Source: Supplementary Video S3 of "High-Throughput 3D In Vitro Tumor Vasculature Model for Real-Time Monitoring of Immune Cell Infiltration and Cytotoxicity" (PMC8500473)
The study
The authors grow human endothelial cells (HUVECs), lung fibroblasts and colorectal cancer cells together in fibrin gel in a microfluidic chip for about 5 days, so that perfusable vessels form around cancer cell clusters. They then add human primary natural killer (NK) cells and compare several cancer lines.

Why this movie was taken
It is the SW48 cancer line (molecular subtype CMS1) example of the NK cell assay; NK cells were introduced into the vessels by gravity-driven flow from a side channel. Red: blood vessels (lectin). Green: cancer cells (EpCAM antibody). White: NK cells (CellTrace Far Red). Blue: dead-cell signal. Fibroblasts have no stated label. Single panel, confocal live imaging at 37°C; printed clock in hours:minutes, 00:00 to 22:40, about 5 min per frame. Scale bar 200 µm. The NK cell dose used here (0.05 or 0.1 million per ml) is not stated.

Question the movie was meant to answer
Where do the NK cells go over about a day, and does the dead-cell signal change in the cancer cells or in the vessels, and when?

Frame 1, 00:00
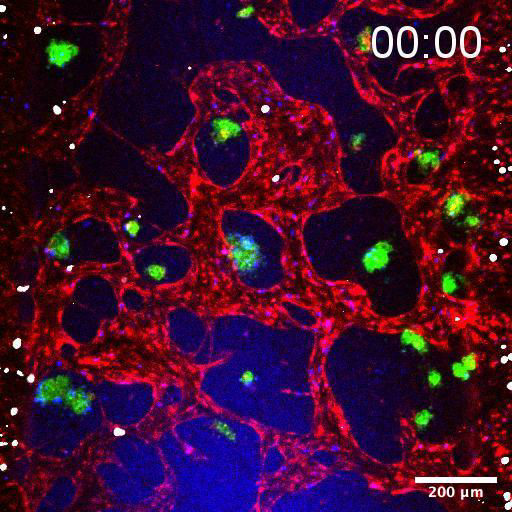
This is a small vascularised tumour grown in fibrin. HUVECs have assembled into a connected vessel network, seen by lectin as broad, sheet-like channels and narrower tubes enclosing islands of gel, with a few thin, sprout-like endothelial processes ending blindly in the gel. Unlabelled fibroblasts, probably spread through the matrix, normally support such vessels with growth factors and matrix. The SW48 cells sit as compact EpCAM-positive clusters, mostly inside the islands, so many are separated from the nearest vessel by gel.

NK cells carried in by flow must adhere to endothelium, cross it and migrate through fibrin before they can touch a tumour cell and release perforin and granzymes. The experiment asks whether they make that journey, and whether tumour or endothelium dies.

At the start, NK cells are concentrated along the two lateral margins, with only a few scattered over the interior network; a single plane cannot show which are inside a lumen. Death already exists: dead-cell signal marks parts of several clusters, notably the central and lower-left ones, and puncta dot the vessels. With so few NK cells nearby, this is probably culture-related baseline death. The diffuse haze in the gel, strongest in the lower islands, is not cell-shaped and should not be counted as killing.

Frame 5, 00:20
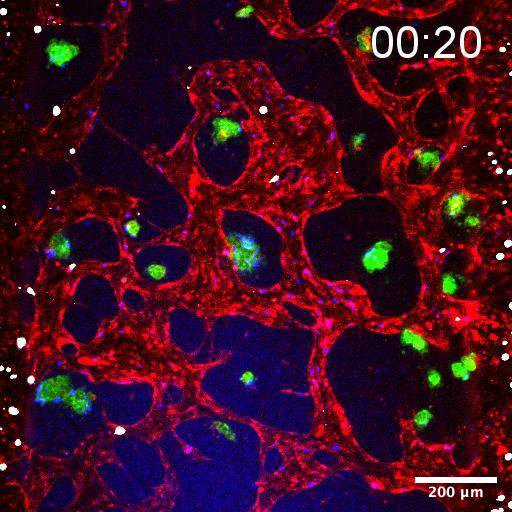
The NK cells inside the network appear held in place rather than carried along by flow. Over 20 minutes, those over the vessel sheet above the central cluster and beside the lower-left clusters stay within roughly a cell width of where they began. This suggests adhesion to endothelium or lodging in narrow lumens. One over the vessel sheet becomes more elongated, and one at the left edge of the network shifts inward by about 20 µm, so at least some are probably starting to crawl. The NK cells crowded along the lateral margins rearrange more, but no sustained advance into the interior is visible, and no new NK contact with a tumour cluster is clear.

Killing is not evident yet: dead-cell signal in the central and lower-left clusters and the vessel puncta stays close to its starting pattern. The diffuse haze in the lower gel fades steadily while the clusters do not, which fits unbound dye redistributing or bleaching rather than any change in viability. The endothelial sprouts also hold their shape.

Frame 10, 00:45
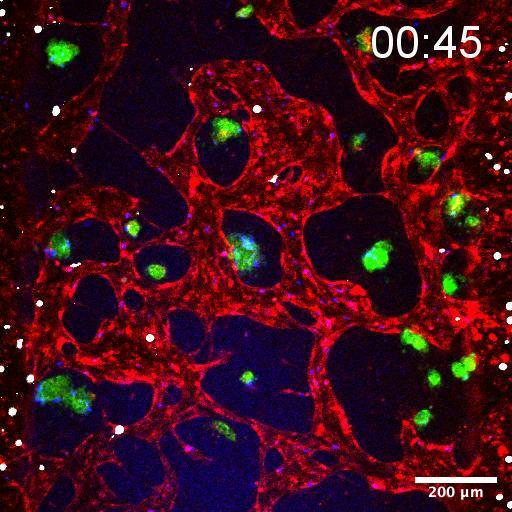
At least one new NK cell has reached the interior through the vessels and stopped there. It first appears at 00:30 in the broad channel above the lower-left clusters, with no cell crawling toward that spot five minutes earlier. It then stays round and nearly still for 15 minutes. Flow delivery followed by capture on endothelium, probably through selectins and integrins, best fits this, although entry from another focal plane is possible.

NK cells already in the network behave differently. One at the left edge of the network travels roughly 40 µm in five minutes, continues more slowly, partly backtracks and then pauses, more like crawling than passive transport. The cell above the lower-left island's sheet lengthens along the vessel, while the one above the central cluster shifts about 15 µm.

No NK cell clearly crosses into the gel or touches a cluster. Dead-cell signal in tumour and vessels shows no sustained rise, so delivery and adhesion still precede any visible killing.

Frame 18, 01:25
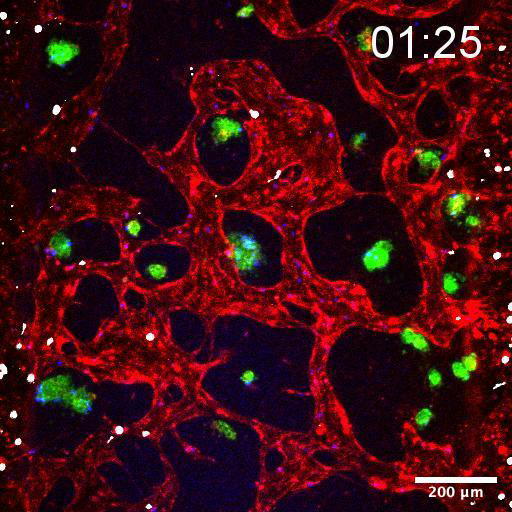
The NK cells now split into cells held in place and cells that crawl along the vessels. In the narrow vessel by the lower-left islands, a second NK body appears against the stationary round cell by 01:00. It then stretches out and, by 01:25, has rounded up about 65 µm along the vessel wall. Shape change at a few µm per minute fits active, actin-driven crawling better than flow. This cell probably overlapped the round one or came from another plane; division is less likely.

The round NK cell captured at 00:30 has still not moved after almost an hour, so it is firmly arrested, lodged or simply non-motile. The one above the central cluster's sheet loses its round outline as it shifts slightly. More NK cells, some elongated, now lie just inside the left margin, and one lies between two clusters on the right, without clear contact.

Dead-cell signal rises nowhere, so recruitment and patrolling still precede detectable killing. The tumour clusters largely keep their pattern, but more than half of the starting puncta on the vessels have faded together with the gel haze. Dead cells do not recover, so dye loss or clearance of loose debris is the likelier cause.

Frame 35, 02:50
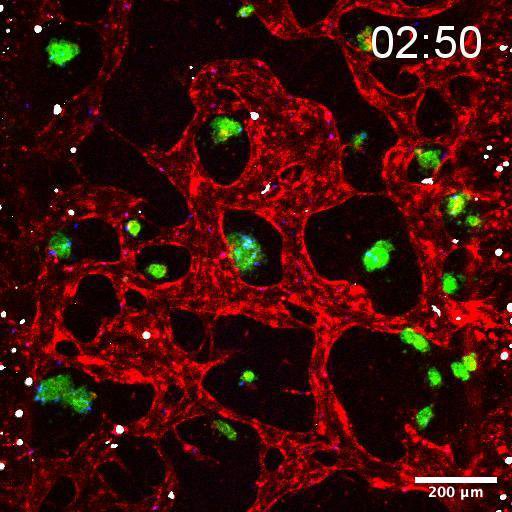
The NK cells are still mostly patrolling vessels, but one now appears to have crossed a tumour-containing gel island. From the vessel below the left island, it moves into the gel at about 01:55, rests against the inner edge of the SW48 cluster at 02:20–02:30, and reaches the upper vessel edge by 02:45, roughly 125 µm from its start. That makes it the first candidate for extravasation and migration through fibrin, although it could have passed above or below the cluster in a vessel at another depth.

A small, EpCAM-negative dead-cell spot appears in the gel at 02:45, exactly where this NK cell lay at 02:35–02:40. It could be a fibroblast hit in passing, tumour debris, or a fragment left by the NK cell. The cluster itself gains no signal, as expected if the contact there was too brief for a stable lytic synapse.

Elsewhere, NK cells near the arrested cell by the lower-left islands repeatedly move away and return, suggesting local searching. The elongated cell over the central sheet shifts about 40 µm. The cell captured at 00:30 stays essentially put.

Baseline death signal is fading rather than rising: the central cluster has lost about a third of it, most vessel puncta are gone, and so is nearly all the gel haze, which fits falling dye availability.

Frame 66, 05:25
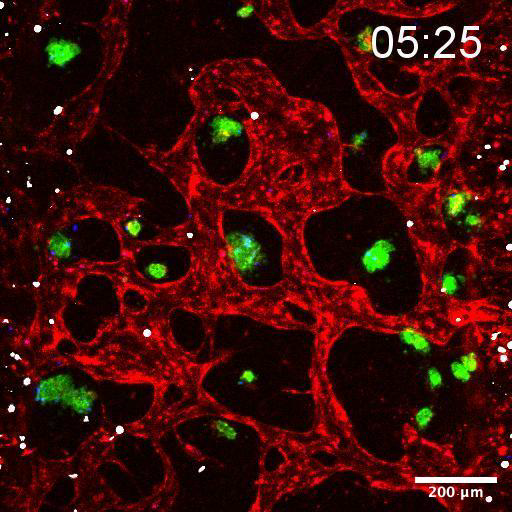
NK cells are now surveying tumour as well as vessel. The NK cell over the central sheet moves along the vessel beneath the upper island, then turns toward the network junction, with a net shift of roughly 200 µm by 05:00. It then rounds and stays there to 05:25. At about 2 µm per minute, with changing shape, this fits active crawling.

In the lower-left island, an NK cell reaches the SW48 cluster around 04:10 and NK bodies lie over or beside it through 05:20; by 05:25 one sits just below it in the gel. On the right, an NK cell touches a cluster beside the vessel at about 04:45, and one touches it again at 05:25. These are the best contact candidates so far, probably after extravasation, though overlap in depth remains possible. Other NK cells keep passing the right-hand clusters, while the cell captured at 00:30 remains put.

Contact has not produced tumour killing: an hour or more of NK presence on the lower-left cluster brings no gain in dead-cell signal. The spot left beside the left cluster at 02:45 brightens steadily, so it marks a dead cell or fragment taking up dye and not a flicker. Older signal goes on fading, to about half its starting level in the central cluster, and few vessel puncta remain. The endothelium stays intact.

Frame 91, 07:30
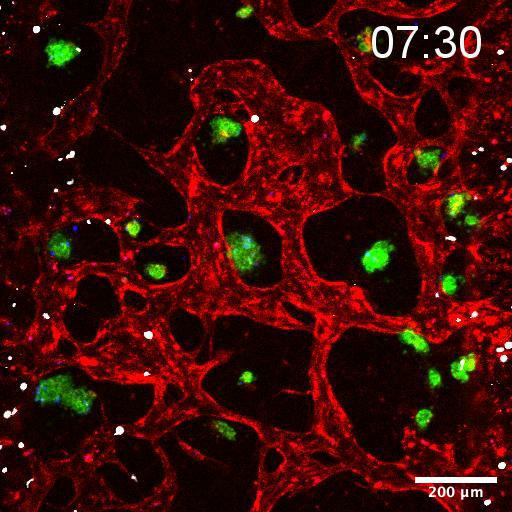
NK cells keep making visits to tumour clusters, but none produces a clear kill. The NK body just below the lower-left SW48 cluster at 05:25 is probably the one about 70 µm away by 05:45. The NK cell resting near the central junction elongates, then moves off toward the upper left by 06:05. On the right, NK cells crawl over one lower cluster on and off from about 05:35 to 07:30, changing shape and position. By 07:30 NK cells lie along the rim of the left island, and one that came up from below now touches the inner edge of the upper-left cluster. Crawling on without settling fits scanning without the sustained activating signal that stabilises a lytic synapse, though overlap in depth could mimic contact.

Three round NK cells inside the network, including the one captured at 00:30, hardly move, while elongated neighbours approach and leave the one by the lower-left island. They are probably non-motile rather than hunting.

Tumour dead-cell signal is now near its lowest, well below the start: the central cluster keeps less than half of its early signal and the left-island cluster has also dimmed. Loss of dye or clearance of early dead cells is likelier than recovery. New killing must therefore be judged against this lower floor. The endothelium remains continuous.

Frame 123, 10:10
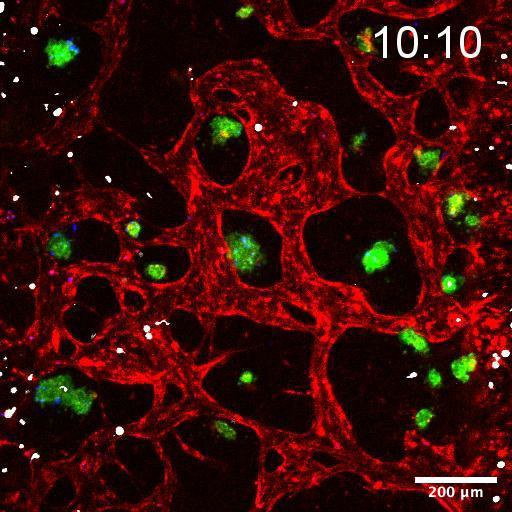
The first good candidate for NK cell killing of tumour appears at the upper-left SW48 cluster. An NK cell reaches it at about 07:25 and sits on its inner edge at 07:30; dead-cell signal appears at that contact site by 07:50. An NK cell then crawls over the cluster until about 09:15 while the signal at that edge grows, and it persists to 10:10 with the rest mostly unmarked. Membrane failure about 20 minutes after contact fits perforin and granzyme delivery. Elsewhere, primary NK cells delivered granzyme B to adherent cancer cells in single 10–20 minute contacts and killed others more slowly through Fas ligand (PMC5216932). A dying NK cell or fibroblast at the edge could look the same.

A second candidate is starting: an NK cell lies on the small cluster at the vessel wall beside the left island from about 09:00 to 09:40, and its signal is rising by 10:05. Contact alone still does not predict death, since NK cells meet the lower-left cluster from 07:50 without a gain.

Moving NK cells have increased, from about 15 in view over the first six hours to about 23, while stationary ones stay near 25. Primary NK cells polarise after 6–10 hours in culture (PMC5216932), which could explain this, as could later arrivals. Some now lie in gel beyond the vessels. The endothelium stays continuous.

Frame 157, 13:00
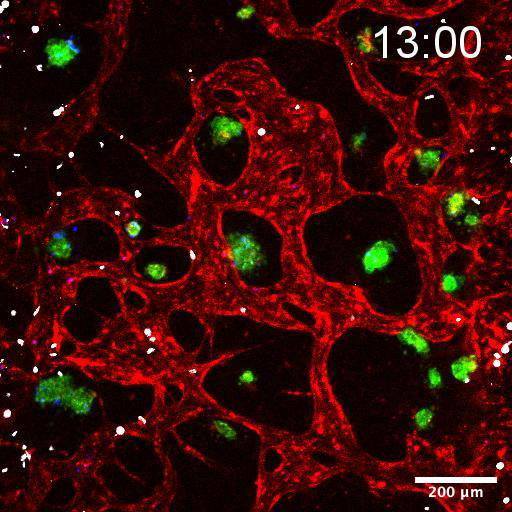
The small SW48 cluster lodged at the vessel wall beside the left island becomes a stronger kill candidate. An NK cell lay on it from about 09:00 to 09:40; dead-cell signal, already rising at 10:10, brightens around its rim to about 11:25 and then stays up to 13:00. Other NK cells pass close by at about 10:40 and touch it again near 11:15, but by then the rise is well under way. Signal that emerges about an hour after first contact, with no NK cell attached, fits delayed death after a finished attack, through granzymes or a slower death-receptor route. The cluster keeps its EpCAM and shape, so death is probably partial.

The cluster in the left island also gains dead-cell signal, modestly, along its upper edge from about 10:40. An NK cell enters that island only by about 12:05, so this visitor is probably not the cause.

The large right-central cluster gives the clearest failure. An NK cell crawls over it for nearly an hour, from 11:05 to 12:00, then leaves across the gel, and dead-cell signal does not change. Long contact is therefore not enough, provided the cell was truly touching.

Moving NK cells keep increasing, to nearly 30 in view. The upper-left edge stays marked. Vessels remain continuous, so new death is local to tumour.

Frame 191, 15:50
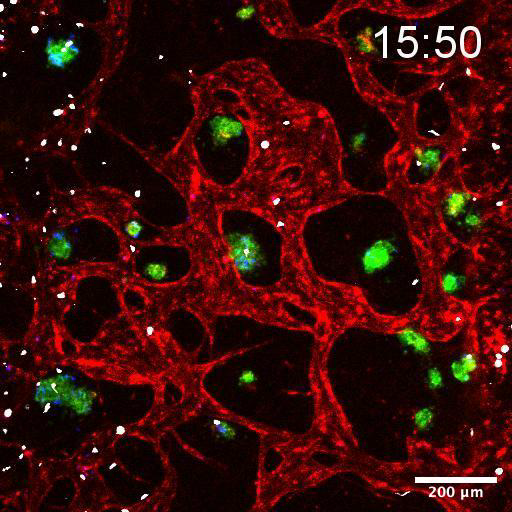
NK cell killing has moved from isolated candidates to several SW48 clusters at once. The clearest case is the small cluster beneath the lower central island. An NK cell touches its edge at 14:45 and moves onto it; dead-cell signal appears by 15:05 and is obvious by 15:30, with the NK cell still there at 15:50. Membrane failure 20 minutes into a sustained contact fits perforin and granzyme release well.

The central cluster follows the same order. An NK cell arrives at its lower edge at 14:25 and NK cells stay over it to 15:50, while signal starts to rise at about 14:45–15:00 and roughly doubles on that side. In the upper-left cluster, a second focus of death appears from about 13:30 on the outer, lower side, where NK cells settled at about 13:10, well away from the edge marked earlier. This suggests new targets being hit rather than spread from one dying cell. NK cells also gather along the lower-left cluster's upper edge and then lie over it, with a more modest rise.

Moving NK cells now number about 40 in view, so more encounters probably explain part of this. EpCAM and cluster outlines remain, so death is probably still partial. The large right-central cluster stays unmarked even though an NK cell enters its island. Vessels stay continuous without a comparable rise, so cytotoxicity appears tumour-selective.

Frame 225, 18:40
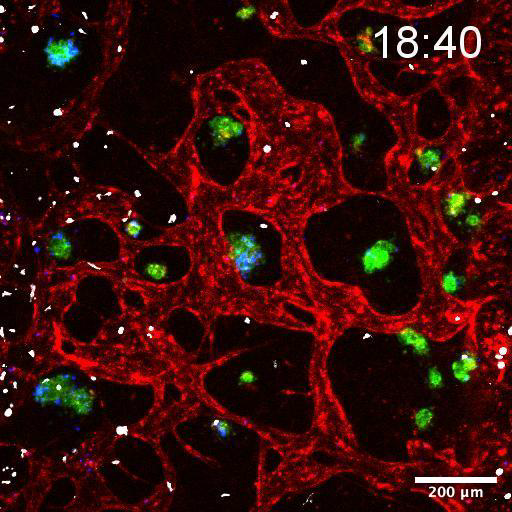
NK cell killing is now deepening within clusters already hit rather than spreading evenly to new ones. In the central SW48 cluster, dead-cell signal extends across the core and lower side by about 16:45 and goes on rising to 18:40, although NK cells leave it at about 16:50. Continued permeabilisation after departure fits lytic delivery and detachment or slower death-receptor killing, with possible further hits between frames.

At the small cluster beneath the lower central island, an NK body stays through the interval. Dead-cell signal holds a plateau there and EpCAM signal falls by roughly a quarter, so some cells are probably being lost while the cluster itself persists. The upper-left cluster also gains signal, with NK cells over it. NK cells keep moving over the lower-left cluster, and its outer end brightens late.

The large right-central cluster remains unmarked with no new contact. Right-hand clusters differ: an NK body sits on one lower cluster through the whole interval and NK cells spend hours on an upper one, yet only small dead spots form. Lack of lasting contact therefore cannot explain their survival; the NK cells there may be inactive, or only overlap in depth.

The NK cell captured at 00:30 and the one that settled beside it now look small and fragmented, possibly deteriorating. Vessels remain continuous without a comparable rise in death.

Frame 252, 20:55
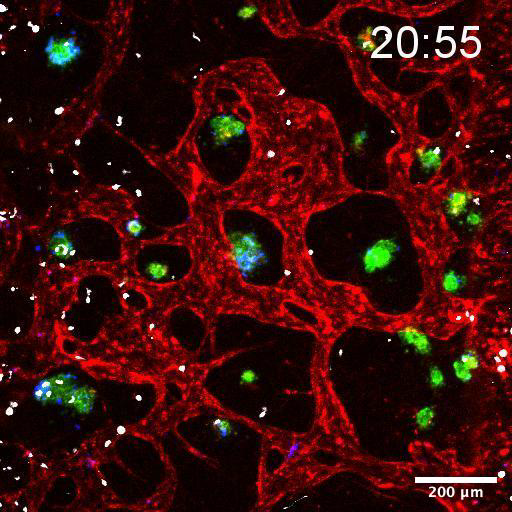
NK cells are now accumulating on SW48 clusters already marked by death, rather than only visiting singly. At the outer end of the lower-left cluster, one or two NK cells are present by 19:50 and several by 20:55, where dead-cell signal is already strongest. In the left island, NK cells reach the cluster by 20:30 and are bunched over it at 20:55. Chemokines or damage signals may favour such gathering, though longer retention of randomly moving cells could do the same. Dead-cell signal has risen only modestly so far, as expected if killing lags contact.

The neighbouring small island's cluster is touched several times between about 19:05 and 20:10. It shows no death while NK cells are on it, but a faint rise begins at about 20:35 with none attached, so a delayed effect may be starting.

The cluster in the upper island gains small dead-cell spots along its rim from about 19:00 although no NK cell is seen to overlap it. Hidden contact at another depth, or spontaneous death, could explain this, and it warns against crediting every new signal to NK cells.

A new elongated dead-cell signal appears along the lower central vessel by 20:00 and persists. It could be an endothelial cell, a fibroblast or an NK cell; the vessel stays continuous there, so this is isolated death, not network failure.

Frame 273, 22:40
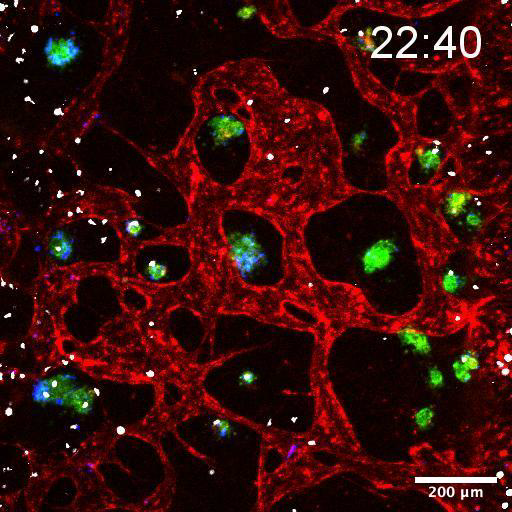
NK cells that bunched on the left-island SW48 cluster have mostly dispersed, leaving more dead tumour cells behind. Several move over it until about 21:30, but only one or two remain by 22:05. Dead-cell signal strengthens along its rim and lower side from about 21:05 and stays high to 22:40, which supports the earlier gathering as productive.

The neighbouring small island's cluster more than doubles its dead-cell signal between 20:55 and 22:15, while no NK cell lies on it; one is there only at 22:40. Death thus follows contacts that ended near 20:10, which fits delayed killing, perhaps through death receptors.

A fresh target is hit in the lower central island. Its small cluster, unmarked for most of the day, receives an NK cell at 21:10; one stays on or beside it, and signal appears by about 22:10–22:25. Dead-cell signal also deepens in the outer end of the lower-left cluster, where NK cells persist, and a small right-hand cluster gains a little. The large right-central cluster stays spared.

Another dead-cell signal appears along the upper-left vessel, and the elongated one below persists; neither cell's identity is known. Vessels remain continuous. About 50 moving NK cells are now in view, more than three times the early number, so after nearly a day death is mainly in tumour but patchy.

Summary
HUVEC vessels surround SW48 clusters in fibrin, so NK cells delivered by flow must adhere, leave the vessel and cross gel to reach tumour. At 00:00 they sit mainly at the lateral margins. One is captured inside the network at 00:30, and by 01:25 others crawl along vessels. A first possible gel crossing occurs at about 01:55–02:45, leaving a small dead-cell spot of unknown identity on its path. Probable tumour contacts begin around 04:10 but cause no clear death for hours.

Dead-cell signal appears at the upper-left cluster at 07:50, about 20 minutes after contact, and in the small cluster at the vessel wall from about 10:05, after contact at 09:00–09:40. The central cluster (contact 14:25, signal by 15:00) and the one beneath the lower central island (14:45, 15:05) follow, and the lower central island's cluster at about 22:10. NK cells gather on marked clusters by 20:55. By 22:40 signal is strong in the upper-left, central, left and outer lower-left clusters, while the large right-central cluster is spared. Vessels remain continuous.

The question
The movie answers partly. NK cells go from the margins to vessels (00:30–01:25), then into gel and onto clusters, most densely on the left. Moving NK cells rise from about 15 in view to about 50, mostly after 08:00, while stationary ones stay near 25. Extravasation is probable, but depth is unresolved.

Dead-cell signal first falls: the marked share of tumour area drops from about 18% (partly haze) to 3% by 07:20, and most vessel puncta are gone by 02:50. It then rises locally from 07:50, more broadly from 14:45, and returns to about 18% by 22:40 in a new distribution. Vessels show only isolated new signals, such as the lower central one from 20:00. Selectivity for tumour is well supported here. In this study's HT29 movie tumour signal stays flat although NK cells increase, so imaging alone does not produce the rise; in its LoVo movie signal rises outside tumour too. Causation is less certain, because no NK-free control is shown, and the upper-island cluster gains signal without visible contact.

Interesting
Killing is uneven. An NK cell crawls over the right-central cluster for nearly an hour (11:05–12:00) without any rise, and an NK body sits on a lower right-hand cluster for hours with little effect. Inactive NK cells, target resistance such as higher MHC class I or weaker activating ligands, or false contact in depth could explain this. I am confident of the pattern, not the cause. Tracking contact in 3D, then staining HLA and NKG2D ligands, would separate these.

Death follows contact by about 20 minutes in some clusters and an hour or more in others, even after NK cells leave. Elsewhere, primary NK cells kill adherent cancer cells both by fast granzyme delivery in 10–20 minute contacts and by slower Fas ligand signalling over repeated brief contacts (PMC5216932). Both routes may act here; neither was imaged. My confidence is moderate. Granzyme B and caspase-8 reporters with Fas blockade would test this.

Killing starts as NK cells become motile, after about 8 hours. Primary NK cells polarise after 6–10 hours in culture (PMC5216932), so activation may set the delay, though continued arrival could too. Cytokine pretreatment and varied doses would tell.

An endothelial sprout in the lower central island lengthens by roughly 75 µm, mostly between 10:00 and 14:30, so the vessels probably keep remodelling during the attack. It could be a process moving into focus, and any link to NK cells is a guess. Z-stacks with and without NK cells would test it.

